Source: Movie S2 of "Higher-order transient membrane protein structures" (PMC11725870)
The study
The authors examine how membrane proteins of signalling pathways (three G protein-coupled receptors, an ion channel and the enzyme adenylate cyclase) are arranged in the plasma membrane of HL-1 cells, an immortalised mouse line that behaves like atrial cardiac cells in culture.

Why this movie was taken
It is part of the initial check of the signalling behaviour of HL-1 cells, one of four movies (no drug, isoproterenol, carbachol, adenosine). A confluent culture was loaded with the calcium dye Fluo-8 AM (green, brighter when intracellular calcium rises). By the caption and file number, this is the culture with 10 µM isoproterenol, an agonist of the β1 adrenergic receptor. The proteins are at their natural levels. Single panel, no printed labels, clock or scale bar; frame interval and pixel size are not stated. It is not stated whether the drug was present from the first frame. The file has 815 frames, of which only about 375 are distinct, so many are repeats.

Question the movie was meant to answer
How does intracellular calcium behave over time across a confluent HL-1 culture treated with isoproterenol?

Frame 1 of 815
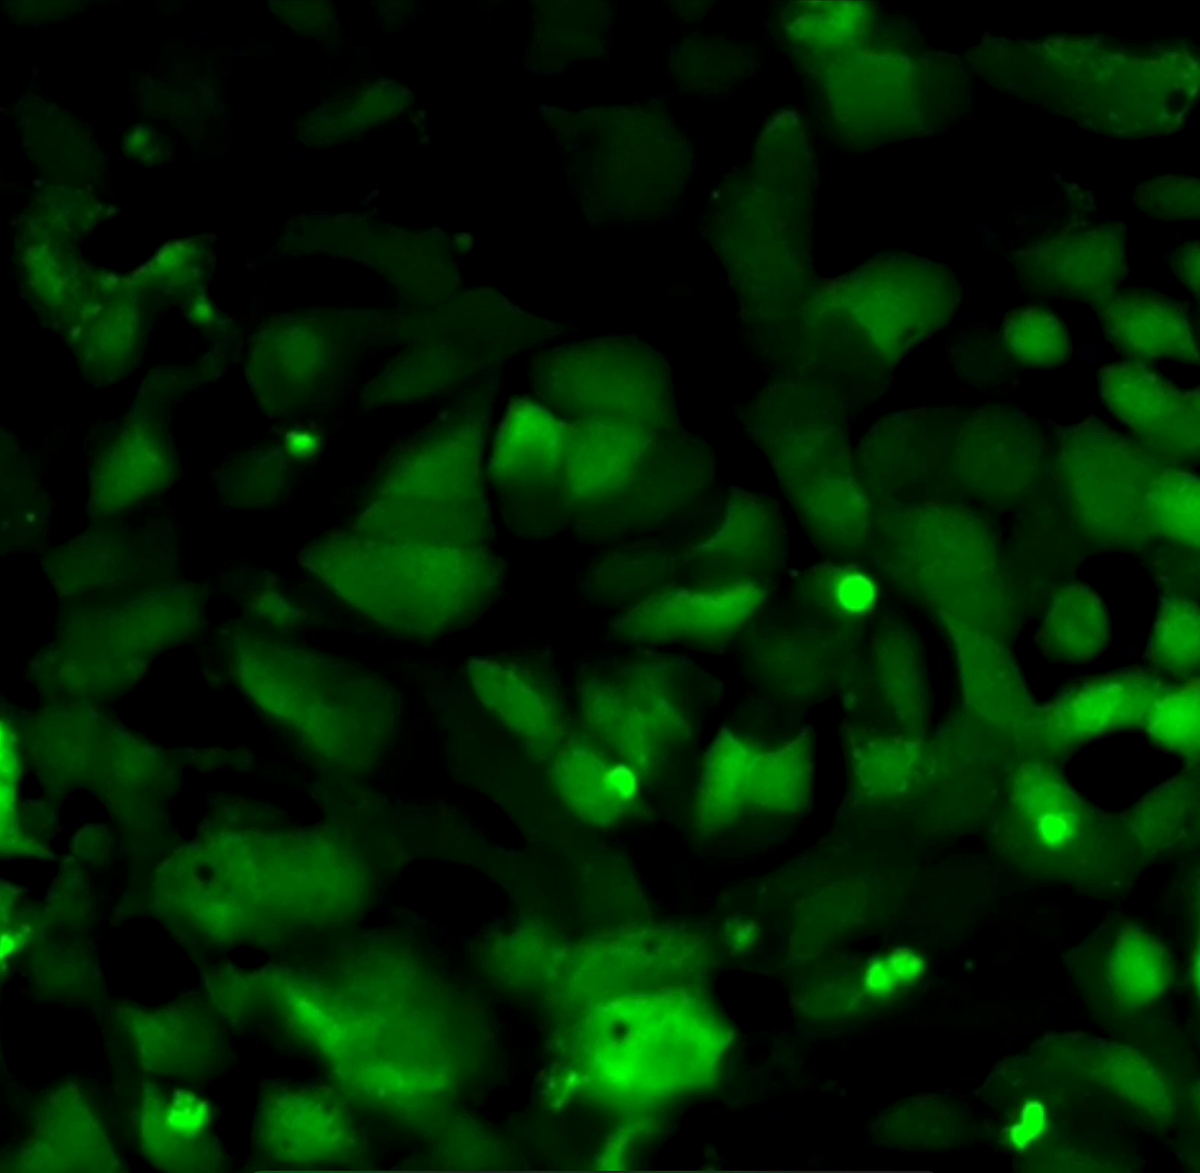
HL-1 cells are atrial-like muscle cells that fire on their own. In cardiac cells of this kind, each action potential opens L-type calcium channels, the entering calcium triggers ryanodine receptors to release more from the sarcoplasmic reticulum, and SERCA and the sodium-calcium exchanger then clear it. Gap junctions pass the excitation between neighbours, so a well-coupled sheet can flash almost as one. Isoproterenol acts upstream of this cycle: β1 receptors activate adenylate cyclase through Gs, and cAMP and PKA then typically enhance calcium entry, store release and reuptake, while cAMP also quickens pacemaking. The movie asks whether calcium in the treated culture shows such rhythmic, coordinated transients.

At this instant the cells form a packed, irregular mosaic, with Fluo-8 spread diffusely through most cell bodies and no wavefront crossing the sheet. The culture is probably between transients, but one frame cannot establish that. Neighbours differ greatly in brightness, which may reflect dye uptake and cell thickness as much as calcium, since Fluo-8 is not ratiometric. A few cells contain dark round inclusions that exclude dye, probably vacuoles. The small, intensely bright round bodies are probably dying cells or fragments with concentrated dye or calcium overload, rather than cells caught firing.

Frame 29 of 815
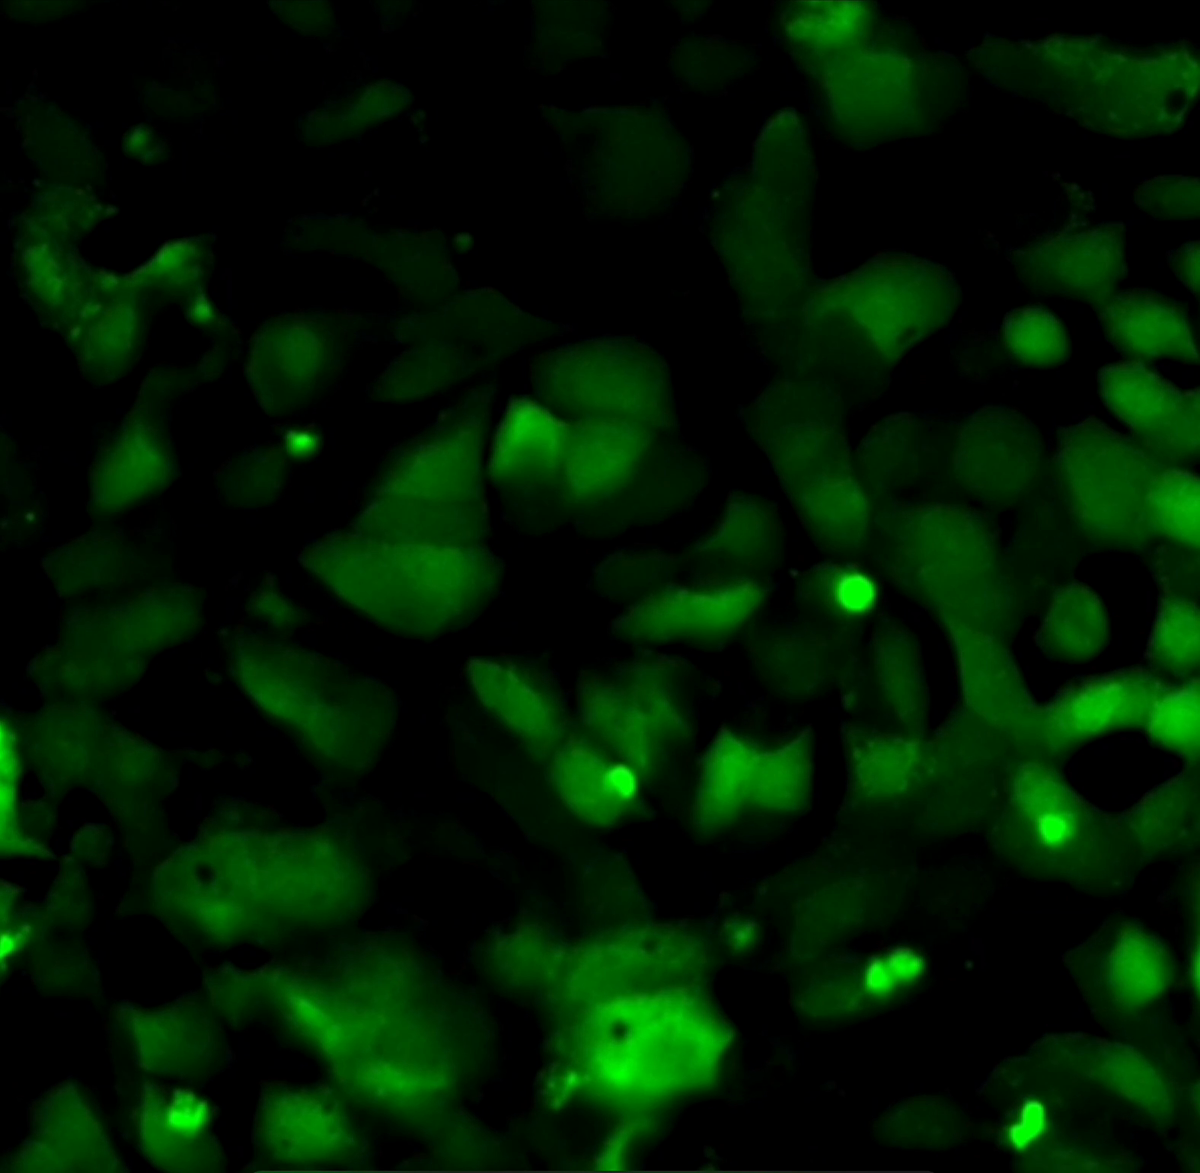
The sheet is probably in the falling phase of calcium handling, with no new firing. Cells throughout the field lose Fluo-8 signal gradually. The faint, flattened cells lose the largest share, and some nearly vanish by the end; the thicker cells lose at least as much signal in absolute terms but a smaller fraction, and the intense round bodies barely change. No cell flashes and no wave passes. A slow fade shared by scattered cells fits the tail of a transient that began before the recording, with SERCA returning calcium to the store and the sodium-calcium exchanger exporting it; β1 signalling typically speeds this uptake by having PKA phosphorylate phospholamban.

Frame 1 may therefore have caught a decay in progress rather than true rest, as I first suggested. Dye bleaching could also produce a fade this smooth, and thin cells would seem to lose most because they sit near the display's black level. A sudden shared rebound would favour calcium decay; continued steady dimming would favour bleaching.

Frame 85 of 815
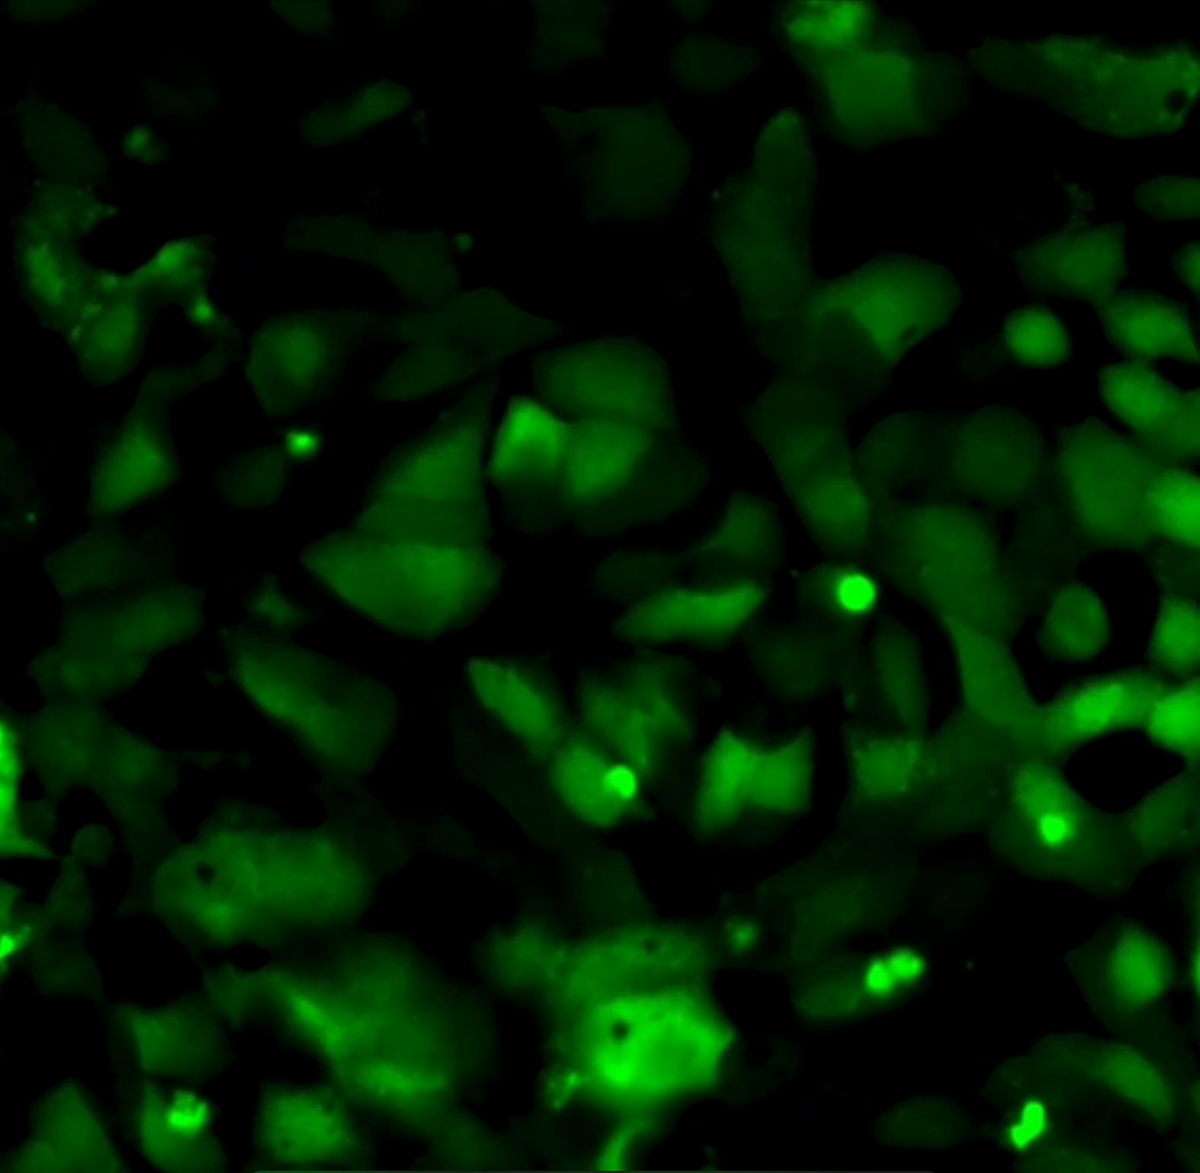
The sheet fires a complete calcium transient, and the rise crosses it as a wave. It begins about frame 33 in the cells along the side that holds the large thick cell and the brightest vacuole-bearing cell, covers most of the field by frame 37 and reaches the spread cells on the far side by about frame 39. That order fits excitation entering from one side and passing through gap junctions. Signal then falls over the remaining 40-odd frames to nearly its starting level, with no second rise. A quick rise and slow fall fits store release triggered by calcium entry, followed by slower clearance by SERCA and the sodium-calcium exchanger. The rebound favours calcium decay over bleaching for the earlier dimming.

Thick cells take part: the large thick cell gains nearly half of its resting signal. The thin cells gain most in proportion because they start near black. A lamp flicker would brighten every cell at once, so the moving front argues strongly against one. How isoproterenol contributes cannot be read from one beat.

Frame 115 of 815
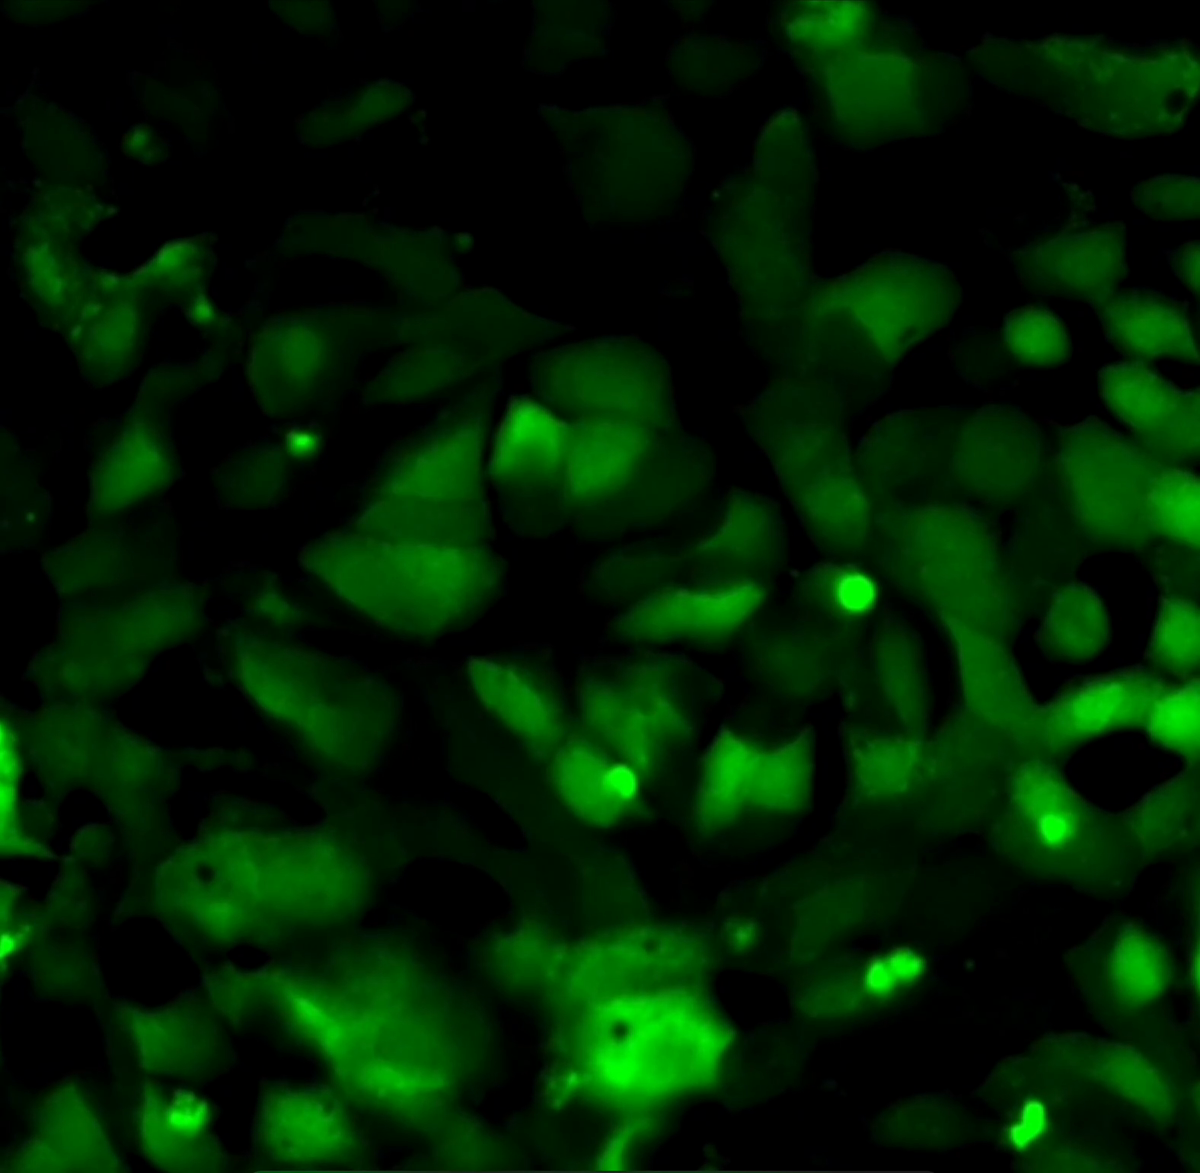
The sheet goes through a second shared calcium rise, so the activity is repeated, though two rises cannot establish a regular rhythm. The wave starts from the same side as before: cells around the large thick cell and the brightest vacuole-bearing cell brighten by frame 87, the middle of the sheet by 91 and the far spread cells by 95. Signal peaks there, early in the interval, then fades more slowly and is still above its starting level at the end. This asymmetry fits fast calcium release from the sarcoplasmic reticulum and slower removal by SERCA and the sodium-calcium exchanger.

Thin cells gain about half of their resting signal or more, thick bright ones 10 to 40 per cent. A lamp fluctuation would scale all cells alike and at the same instant, so both the unequal gains and the moving front exclude it as the main cause. The centres of the unlabelled gaps stay dark. A second passage from the same side suggests one dominant pacemaker beyond that edge of the field, with gap junctions carrying excitation onward.

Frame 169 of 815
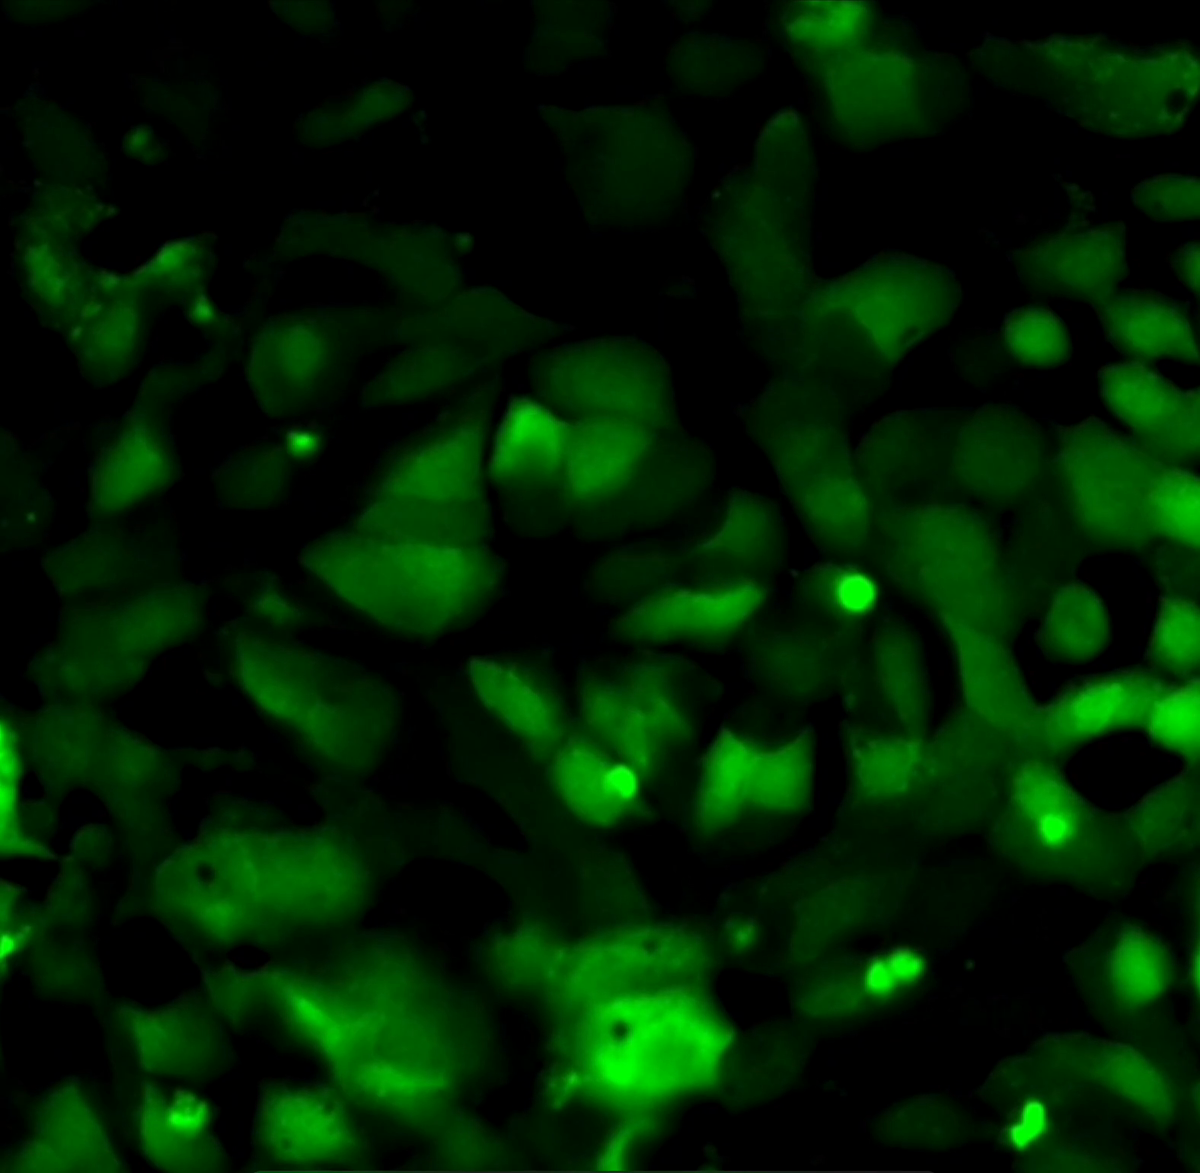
The sheet fires a third shared calcium rise, 50 to 60 frames after the second, as the second was after the first, so the rhythm begins to look regular. Cells first keep losing Fluo-8 signal, as expected while SERCA and the sodium-calcium exchanger finish clearing the previous transient. The rise then begins about frame 143 at the edge beyond the brightest vacuole-bearing cell, sweeps through the centre by 147 and reaches the far spread cells by 151, before a slower fade. The same route in three successive beats fits spontaneous action potentials from one source, spread through gap junctions. In other HL-1 cultures gap-junction coupling is the main determinant of conduction speed (PMC3938655).

The thicker cells rise too, by a smaller share of a stronger resting signal. In the untreated culture of this study, rises are mostly 105 to 126 frames apart. If the two movies play at the same rate, this culture beats about twice as fast, as β1 signalling to cAMP and the pacemaker would predict, although one culture per condition cannot exclude ordinary variation.

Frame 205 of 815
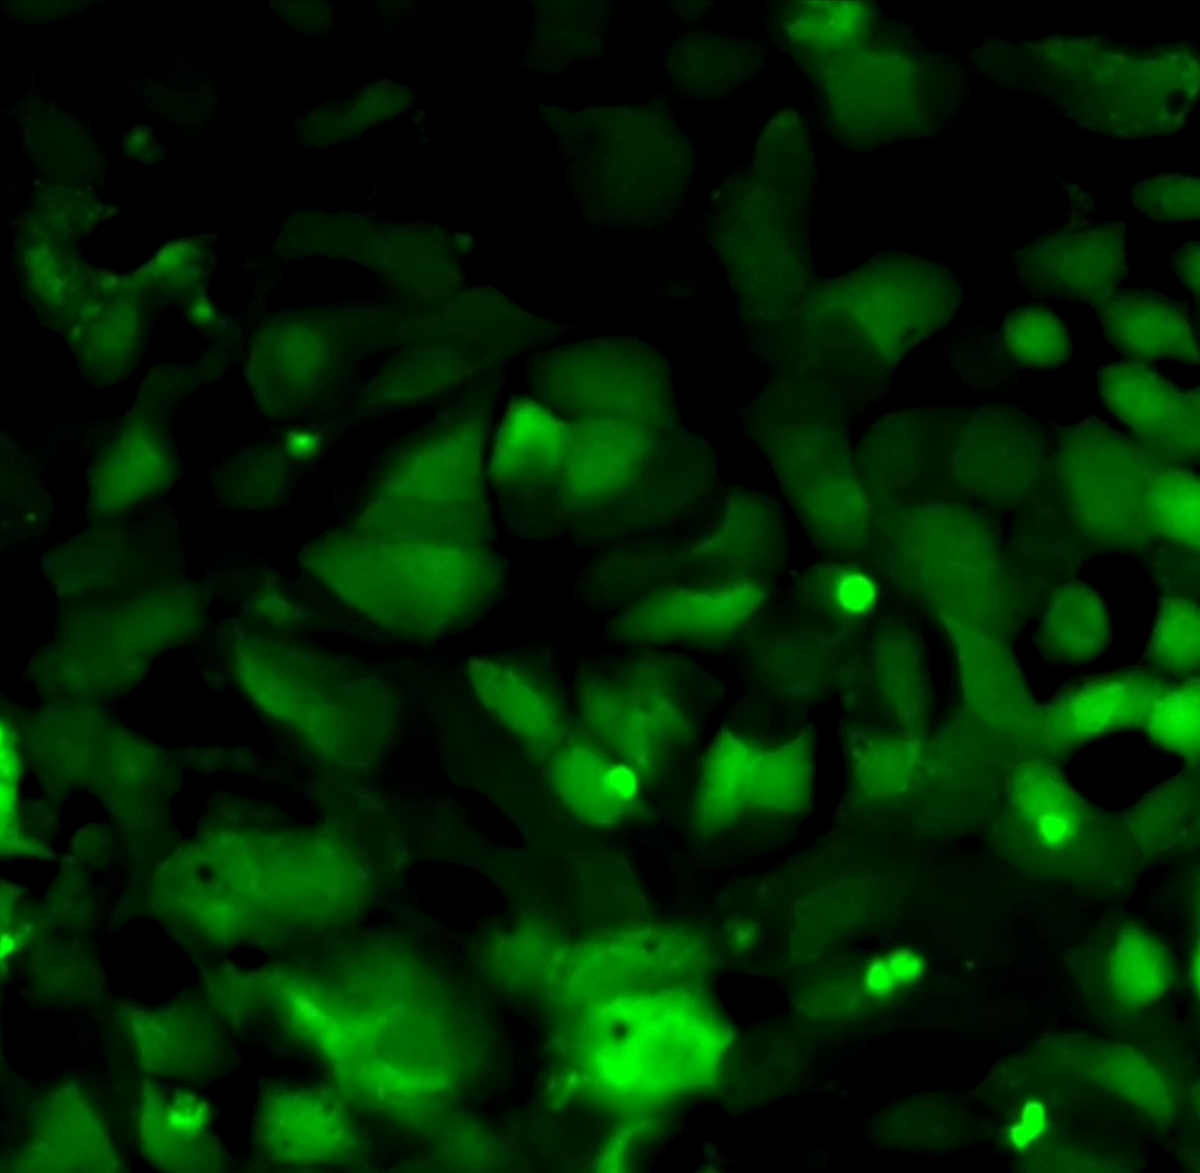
The sheet begins a fourth calcium rise, and this interval ends while the wave is still crossing it. At first the cells keep dimming, consistent with SERCA and the sodium-calcium exchanger clearing the last transient. By frame 199 the cells around the large thick cell and both vacuole-bearing cells have brightened while the far side is still dim; by frame 205 the rise covers most of the sheet, leaving the last spread cells still climbing. The centre of the unlabelled gap stays dark.

Inside the large thick cell the rise is uneven: the cytoplasm brightens strongly as a ring and wedge around a rounded area that gains less. That area is probably the nucleus. Calcium released from the sarcoplasmic reticulum must diffuse in through nuclear pores, and in stem-cell-derived heart cells the nuclear transient rises more slowly than the cytosolic one (PMC6466844). Many other cells show the same dim, rounded centre within a brighter rim, which makes an overlapping neighbour or a focus change an unlikely explanation.

